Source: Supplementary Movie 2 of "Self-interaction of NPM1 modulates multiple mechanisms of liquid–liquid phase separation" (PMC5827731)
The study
The authors mix purified recombinant proteins in a test tube, with no cells, and ask how different regions of NPM1 contribute to phase separation with nucleolar partners. One partner is SURF6-N, residues 1–182 of SURF6, a disordered protein segment with several arginine-rich motifs. They compare full-length NPM1 with shortened versions.

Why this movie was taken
It is one of three matching movies, one per NPM1 version. Here NPM1 is N240, which lacks the C-terminal nucleic acid-binding domain. NPM1 N240 and SURF6-N, 20 µM each, are in 10 mM Tris, 150 mM NaCl, 2 mM DTT, pH 7.5. Single grey panel, spinning disk confocal, focused at the surface of a coated coverslip. Brightness reports SURF6-N labelled with AlexaFluor 647; NPM1 is not shown. The bright round objects are protein droplets. 133 frames; the printed clock runs 00:00 to 02:12, which fits 1 s per frame if read as min:s (unit not stated). Scale bar 10 µm.

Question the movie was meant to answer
How do the droplets behave over time at the coverslip, singly and relative to one another?

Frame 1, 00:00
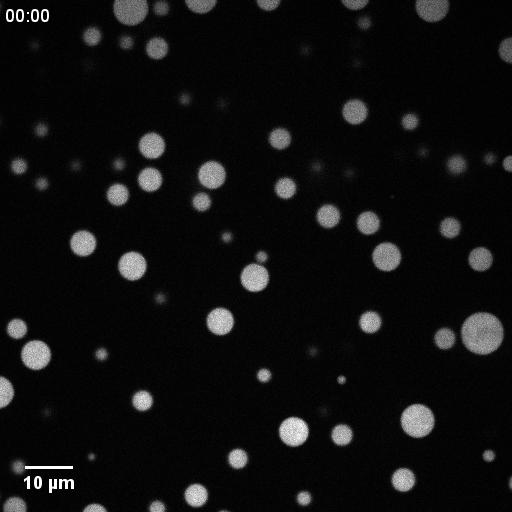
The system is a minimal, cell-free version of the protein network in the nucleolus's outer, granular region. From other work, NPM1 assembles into pentamers whose acidic tracts bind arginine-rich motifs (PMC4786410), including those of SURF6-N (PMC6265330). Because each pentamer offers many binding sites and each SURF6-N chain carries several motifs, the two crosslink and condense into a protein-rich phase. N240 keeps the pentamer-forming domain and acidic disordered region but lacks the nucleic acid-binding domain, so the movie asks how droplets built without that domain move, meet and perhaps merge.

Phase separation has already happened: labelled SURF6-N is concentrated in discrete droplets, with little signal in the solution between them. N240 is presumably there too, but is unlabelled. The droplets have round outlines and fairly even interiors, as expected if surface tension shaped a fluid, though one frame cannot exclude later hardening. They range from about 1 to 9 µm across, so growth or earlier fusion has probably been uneven. Faint, blurred droplets are out of focus; they may lie above the focal plane and still be settling, or be small ones resting on the glass below it. Most droplets are separate, but one small droplet sits against a larger neighbour near the centre; whether they truly touch or lie at different heights is unclear, making them a pair to watch.

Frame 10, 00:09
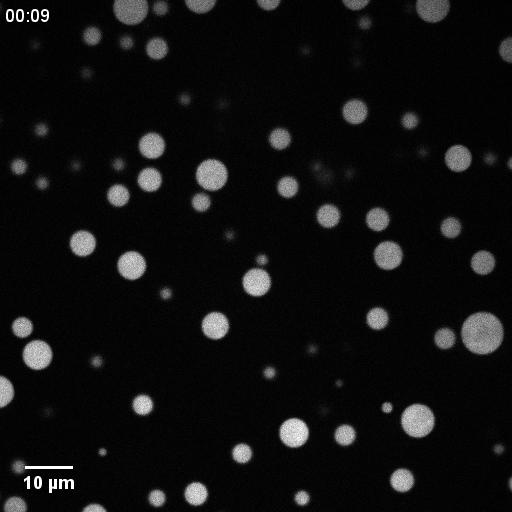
Some droplets diffuse freely while others are held near the coverslip. Several roughly 4–6 µm droplets wander 1–2 µm, within the range expected for thermal motion at this size. The largest complete droplet and many smaller ones hardly move, so size alone does not explain it; surface adhesion probably does. Many faint droplets also stay put, so they are probably small droplets attached to the glass below the focal plane rather than settling ones.

New material does arrive from out of focus: a blurred droplet near one edge sharpens and widens from about 4 to over 5 µm in 5 s, sliding 1–2 µm as it does so, and then stays, consistent with settling.

The first merger is abrupt. Left of centre, a haze beside one droplet disappears as the droplet becomes very slightly elongated at 00:06, and at 00:07 it is round again and has widened from 5.8 to 6.6 µm. It keeps that width, so it probably fused with an out-of-plane droplet. Rounding within about 1 s implies fast liquid relaxation of the N240–SURF6-N network. The watched central pair drifts similarly but remains two droplets, so proximity alone has not produced fusion.

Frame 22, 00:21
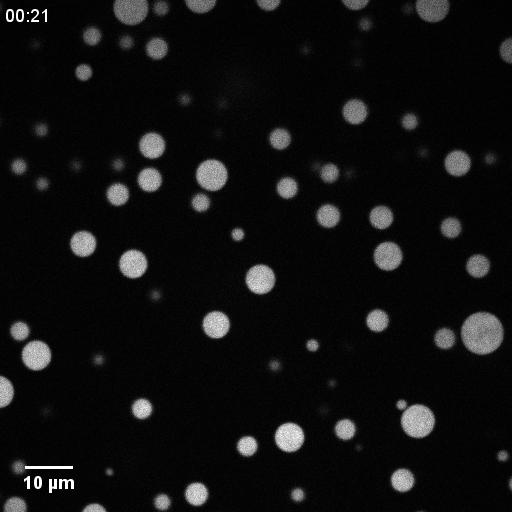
Droplets are now growing by coalescence, and the watched central pair provides a clear case. The small droplet is still beside its larger neighbour at 00:14, though dimmer and blurred as it shifts in height. At 00:15 it is gone, while the neighbour has widened from about 5.8 to 6.1 µm and kept a round outline. Fusion is likelier than drift out of focus, which would not enlarge the survivor; the gain fits a partner nearly 3 µm wide, most of it outside the focal plane. Rounding within about 1 s again implies a fluid N240–SURF6-N network whose crosslinks rearrange quickly, with surface tension driving the merger.

Vertical arrivals also continue. A haze right of centre sharpens into a droplet nearly 4 µm wide that keeps drifting, while the two faint, fixed neighbours beside it persist. Elsewhere, a faint spot at upper left wanders and steadily brightens from 2.3 to 3.5 µm between 00:11 and 00:16. Such smooth change suggests one free droplet moving into the focal plane, not a merger.

The largest complete droplet and its small neighbour remain still and separate, consistent with adhesion preventing contact. At lower right, a small droplet now nearly touches a large one.

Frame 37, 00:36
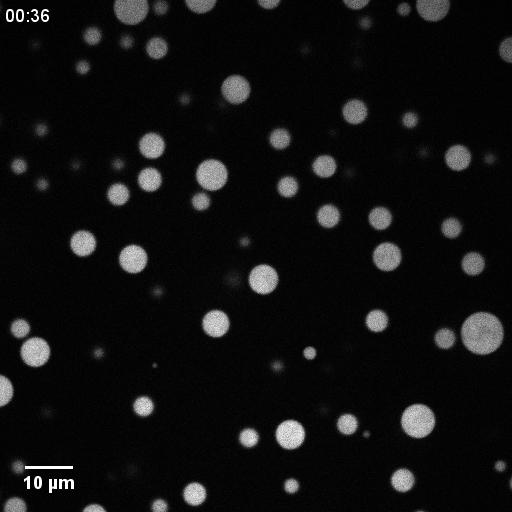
A drifting droplet is captured by one fixed to the glass. The droplet right of centre first widens from about 3.8 to 4.7 µm between 00:28 and 00:33 while both faint neighbours are still present, so this is settling. It has drifted more than a micrometre every 10 s and now lies close between them. At 00:36 the faint neighbour on one side vanishes and the droplet, slightly elongated, jumps about 2 µm toward the place it occupied, widening slightly. They have very probably fused, and the attached droplet's hold on the glass may be pulling the merged one toward it.

At lower right, the outcome of the near-contact is different. The small droplet stays beside its 7 µm neighbour until 00:26, then fades into a blur that lingers until 00:33, without widening the neighbour. It probably moved out of the focal plane, so closeness here has not yet produced a visible fusion.

Higher up, a haze sharpens mainly between 00:26 and 00:34 into a 6 µm droplet, consistent with settling; a faint fixed spot beside it persists. At the upper right edge, another droplet about 3 µm wide comes into focus near a 7 µm one from 00:29. Conversely, a small central droplet dims, so vertical motion is not one-way. The largest complete droplet and its neighbour remain still and unfused.

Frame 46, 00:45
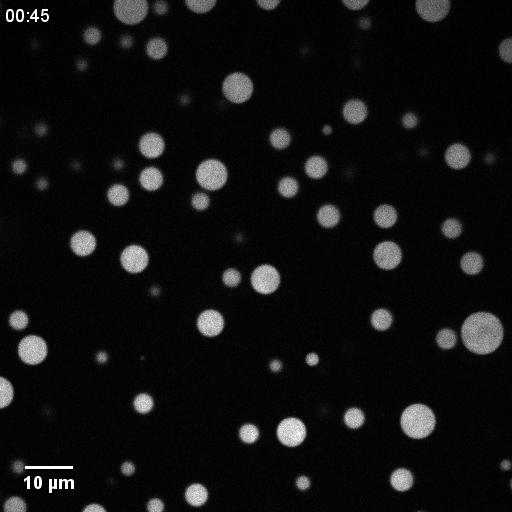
Coalescence is caught in the act at the upper right edge. A droplet about 3 µm wide drifts against its 7 µm neighbour and touches it at 00:43; at 00:44 the two form one teardrop, and by 00:45 it is round again. Both partners are in focus and the intermediate shape is visible, so this is the clearest fusion so far. An N240–SURF6-N droplet several micrometres wide thus relaxes within about 2 s, driven by surface tension.

A second merger enlarges the 7 µm droplet at lower right. A haze appears at its edge, its outline bulges slightly at 00:38, and at 00:39 it is round and has widened from 7.1 to 7.3 µm. The partner lay out of focus; whether it was the small droplet that faded there earlier is unknown.

The droplet that fused right of centre finishes moving to the site of its former neighbour and stops there, having wandered freely before. Fusion with an attached droplet has probably anchored it.

Settling supplies new partners: a haze beside the large central droplet sharpens after 00:40 into a nearly 4 µm droplet, about 2.5 µm from it, making a new pair to watch. The 6 µm droplet higher up widens smoothly to 6.4 µm, consistent with further descent. At lower centre, a 1 µm droplet blurs and vanishes beside a larger one by 00:38; fusion and loss of focus are both possible. The largest droplet's neighbour creeps about 0.2–0.3 µm toward it after 00:39, still without contact.

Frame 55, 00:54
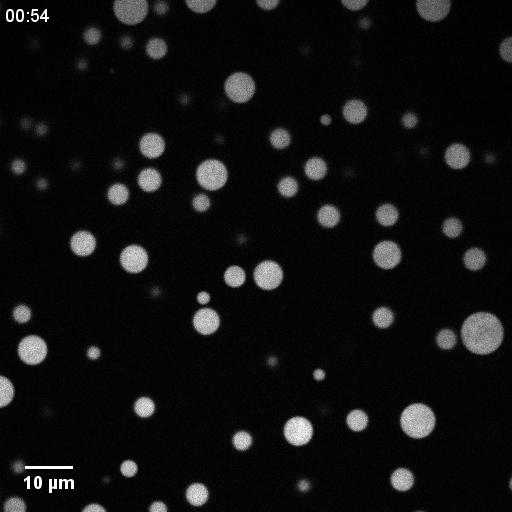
No fusion is clear in this interval; thermal motion and settling mainly rearrange the droplets, bringing some together and separating others. A new droplet appears as haze at 00:50 beside a 5.5 µm central neighbour and sharpens to nearly 3 µm across within about 2 s, consistent with settling. It comes within roughly 0.5 µm of that neighbour, then the gap reopens to about 1 µm. The two have probably not made contact, since the solution between them must drain before their surfaces can join.

The watched pair nearby drifts together and remains separate. Its smaller member widens from about 4 to 4.5 µm as it sharpens, probably by further descent. The lower-centre pair instead diffuses apart, its gap growing from about 4 to 7 µm.

Several small droplets travel 2–4 µm, while others dim, so these are probably not attached to the glass. The largest complete droplet and its neighbour remain still, as expected if adhesion holds them.

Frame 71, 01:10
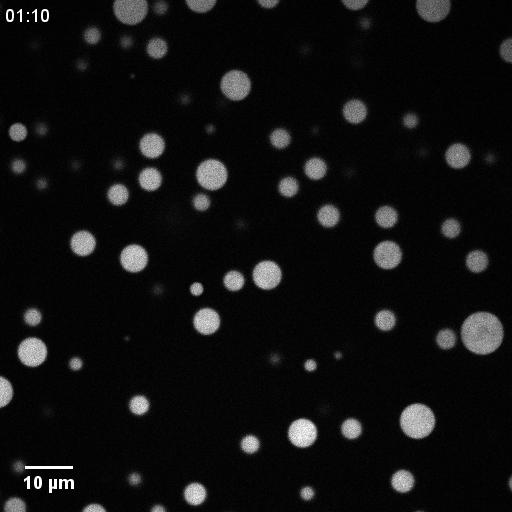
No fusion is clear in this interval, so growth now seems limited by how rarely the N240–SURF6-N droplets meet; round outlines persist, with no sign of hardening. The roughly 2.6 µm droplet that approached its 5.5 µm central neighbour stays about 1 µm away until 00:58, lingers at 1.5–2 µm until 01:08, then diffuses off, leaving a gap near 3 µm. No lasting attraction holds them together. The watched pair nearby makes its closest approach, about 1.3 µm at 01:00, then reopens to about 2 µm without fusing.

Small droplets travel 2–4 µm, plausible for free thermal motion, while larger ones mostly shift under 1 µm; drag near the glass or adhesion could slow them. The largest complete droplet and its neighbour remain fixed. The droplet right of centre that fused with a fixed one also stays put, as expected if it inherited that attachment.

At the left edge, a faint spot brightens into a nearly 4 µm droplet while drifting over 2 µm. This gradual change suggests settling, though unseen fusion is possible. Conversely, a small droplet beside a 5 µm neighbour at upper right dims without enlarging it, so it probably left focus rather than fused.

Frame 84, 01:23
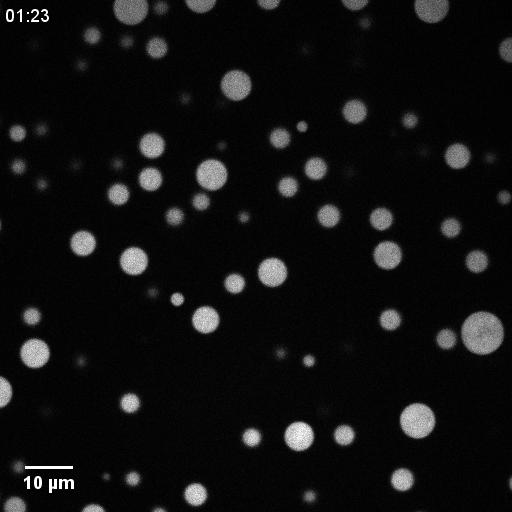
No fusion is clear in this interval, so the system is mainly gaining droplets at the coverslip and reshuffling them. A haze left of centre sharpens over about 10 s into a nearly 4 µm droplet beside its 3–4 µm neighbour, consistent with settling. Small droplets also come into focus higher up and at the right edge.

The roughly 3 µm droplet that earlier left its central neighbour travels over 4 µm, dimming near 01:16 and brightening by 01:19. It is therefore unlikely to be attached. Thermal motion can probably lift such a light droplet off the glass, whereas greater weight keeps large ones down even when they are free to slide. Two other small droplets dim without enlarging a neighbour, so they probably left focus rather than fused.

The watched pair separates, its gap growing from about 2 to 3 µm, again arguing against lasting attraction. At lower centre, both smaller droplets drift about 1 µm closer to the larger one between them. The largest complete droplet and its neighbour remain fixed.

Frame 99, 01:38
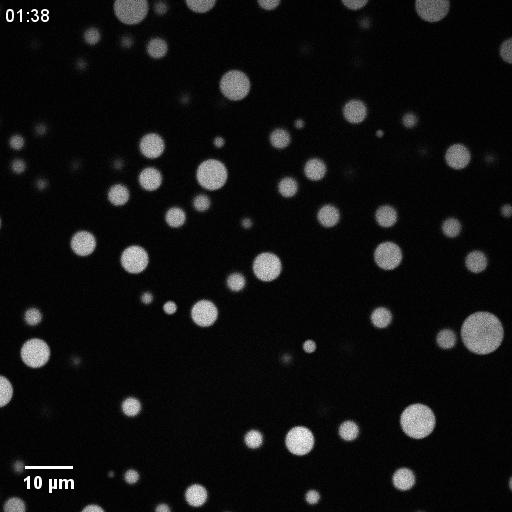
No fusion is clear in this interval; the droplets again meet and part by thermal motion without making contact. The central watched pair drifts back from a gap of about 3 µm to 2.5 µm, while at lower centre the right-hand gap reopens from about 4 to 5 µm, so approaches are still reversible. Left of centre, two small droplets near the glass close from over 4 µm to under 3 µm apart.

Adhesion now looks more likely than drag alone to explain the still droplets. Over 10 s, the freest droplets 4–6 µm wide shift by about 0.8–1.2 µm, close to the motion expected near glass, whereas others of the same sizes shift by only 0.05–0.3 µm. Fixed droplets predominate in the upper half of the field and free ones toward the lower centre and left, so the surface probably holds droplets unevenly. The largest complete droplet and its neighbour also stay fixed.

Vertical exchange continues: small droplets sharpen above and below the centre, while others dim. The recently settled droplet left of centre widens smoothly to 4.7 µm by 01:26, holds for a few seconds, then narrows to about 4.2 µm and dims a little. Fusion would not reverse; a sinking droplet whose widest section passes down through the focal plane would do exactly this. Slow widening alone is therefore weak evidence of fusion, unlike a one-second step that lasts.

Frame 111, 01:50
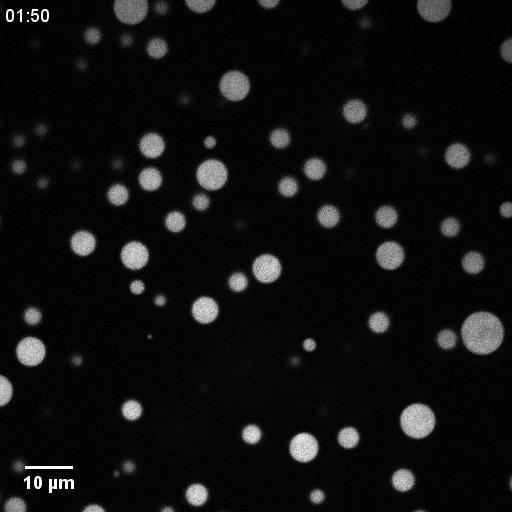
No fusion is clear in this interval, and approaches between droplets remain reversible. Left of centre, two roughly 3 µm droplets come within about 1.5 µm of each other at 01:40, then diffuse apart again. One sharpens as it rises or settles into the focal plane, while the other dims by 01:50. At lower centre, the large droplet slides about 1.5 µm, opening one neighbour's gap and slightly narrowing the other's. The watched pair stays about 2 µm apart.

Since the start, fixed droplets less than about 6 µm wide have narrowed by 0.1–0.4 µm while the largest has widened by 0.1 µm. This resembles transfer of protein from small to large droplets (Ostwald ripening), but it is probably optical. The change has nearly stopped, edges have softened and faint droplets have dimmed, all as expected if the focal plane rose by about 0.25 µm. Freely moving droplets near 2.6 µm still reach their original width whenever they come into focus. Ripening is therefore too slow to detect here, leaving collision and fusion as the likelier route to growth.

Several small droplets right of and above centre fade over a few seconds without widening a neighbour, so they probably left focus. Conversely, a droplet under 1 µm appears left of centre by 01:46. The largest complete droplet and its neighbour remain fixed, still consistent with adhesion.

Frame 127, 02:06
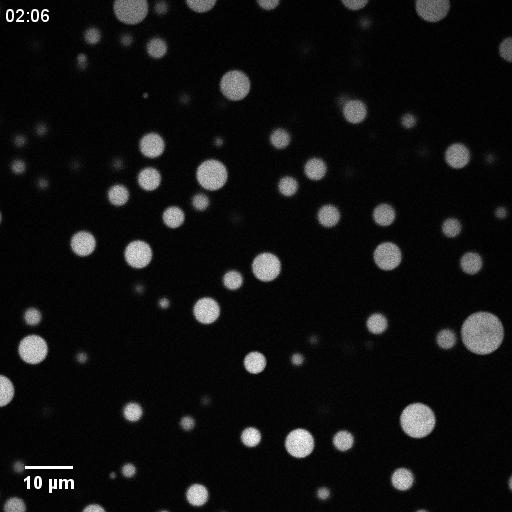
No fusion is clear in this interval; settling again dominates, giving the coverslip droplets new potential partners. Below the centre, a diffuse haze at 01:53 gradually tightens and brightens, becoming a sharp, round droplet about 4.5 µm across by 02:06. It stays well apart from its neighbours, so settling explains it better than fusion. Slow sinking of dense N240–SURF6-N condensate through the buffer would plausibly take this long. A smaller droplet appears lower down by 01:58 but stays blurred.

Smaller droplets still move vertically: one right of the newcomer dims, brightens by 02:01, then fades again, more like thermal bobbing than loss by fusion.

At upper right, a new haze overlaps the edge of a 5 µm droplet, and at upper left a small droplet overlaps a faint one. Neither pair has merged; their members may lie at different heights. The watched pair drifts to about 2.5 µm apart, while the largest complete droplet and its neighbour remain fixed.

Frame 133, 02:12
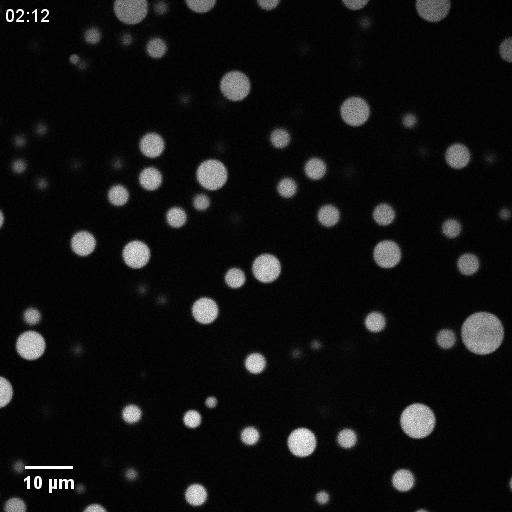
Coalescence resumes in the last second of the movie, showing that the droplets remain fluid after two minutes. At upper right, the haze beside the 5 µm droplet sharpens into a distinct droplet about 3 µm wide by 02:11, consistent with settling. By 02:12 it is gone, and its neighbour is round and has widened from 4.9 to 6.1 µm. That is a volume gain of very roughly 60–100%, depending on where the focal plane cuts the droplets. It would need a partner about 4.5–5 µm wide, plausible if its widest part lay outside the focal plane. Rounding within about 1 s implies that N240–SURF6-N crosslinks rearrange quickly. The haze lay beside its neighbour for many seconds first; that delay probably reflects settling and drainage of the solution between them.

Proximity alone again falls short: at upper left, the small sharp droplet shifts around the faint one, parts slightly and overlaps it again without merging, so they probably lie at different heights. Small droplets below the centre sharpen while others dim, through vertical motion. The watched pair returns to about 2 µm apart, and the largest complete droplet and its neighbour stay fixed and unfused, consistent with adhesion.

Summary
This cell-free system forms liquid droplets, probably because pentameric N240 uses its acidic regions to crosslink arginine-rich SURF6-N. Condensation was complete before recording began, and the labelled SURF6-N stayed concentrated in round droplets throughout. Growth came from collision and coalescence. The clearest merger is at the upper right edge, where contact (00:43), a teardrop (00:44) and a round droplet (00:45) follow one another in focus. The central pair (00:14–00:15) merged side by side. Out-of-plane partners joined droplets left of centre (00:06–00:07), at lower right (00:38–00:39) and at upper right (02:11–02:12). Right of centre, a drifting droplet very probably fused with a fixed one at 00:36, moved to its site and stopped. From about 00:45 to 02:11 no fusion was clear: droplets settled, bobbed, approached and parted. Many stayed anchored, probably by adhesion. The largest complete droplet remained about 9 µm wide; its neighbour crept about 0.3 µm toward it, mostly between 00:39 and 00:47, without fusing. Small fixed droplets appeared to narrow by 0.1–0.4 µm, mostly before 01:30; a slight rise of the focal plane explains this better than ripening, since free 2.6 µm droplets kept their in-focus width.

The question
The movie answers this largely. Singly, droplets stay round; some diffuse, small ones leave and re-enter focus, and others hold their positions (compare 00:00, 01:10 and 02:12). Relative to one another, they usually approach and separate without lasting attraction, but can fuse and round within 1–2 s. The upper-edge event (00:43–00:45) shows this best; the final event (02:11–02:12) supports fluidity after two minutes, though its partner lay mostly out of focus. One focal plane hides many contacts, so fusion frequency and the fraction of contacts that fuse remain unknown. Unlabelled N240 is only presumed present. In the matching movie with full-length NPM1, large droplets are often visibly non-round (length about 1.07 times width, up to 1.2, against about 1.01–1.02 here and with N188). This fits the C-terminal domain slowing relaxation or strengthening surface contact, but those droplets are also larger, and one movie each cannot establish the cause.

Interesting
1. Mobile and anchored droplets of similar size coexist: over 10 s, 4–6 µm droplets shift either about 0.8–1.2 µm or only 0.05–0.3 µm, with fixed ones mainly in the upper field. Patchy coating or different wetting could explain this. I am confident about the mobility difference, less so about adhesion. Track droplets on several coatings and measure contact areas in z-stacks or by interference microscopy.

2. Fusion may spread anchoring. Right of centre, motion fell from about 1.4 to 0.13 µm per 10 s after the droplet merged with a fixed neighbour (00:36). The largest gains also involve anchored droplets joined by settling ones, left of centre (00:06–00:07) and upper right (02:12, very roughly 60–100% more volume). Confidence is moderate, as the capture is one case. Fast z-stacks with two differently labelled droplet populations would show mergers, mixing and pinning directly.

3. Small droplets bob while larger ones stay down, suggesting a balance between weight and thermal motion. Confidence is moderate, since convection could contribute. Tracking height against size could estimate condensate density and show whether losing the C-terminal domain changes it; tracer beads would reveal flow.

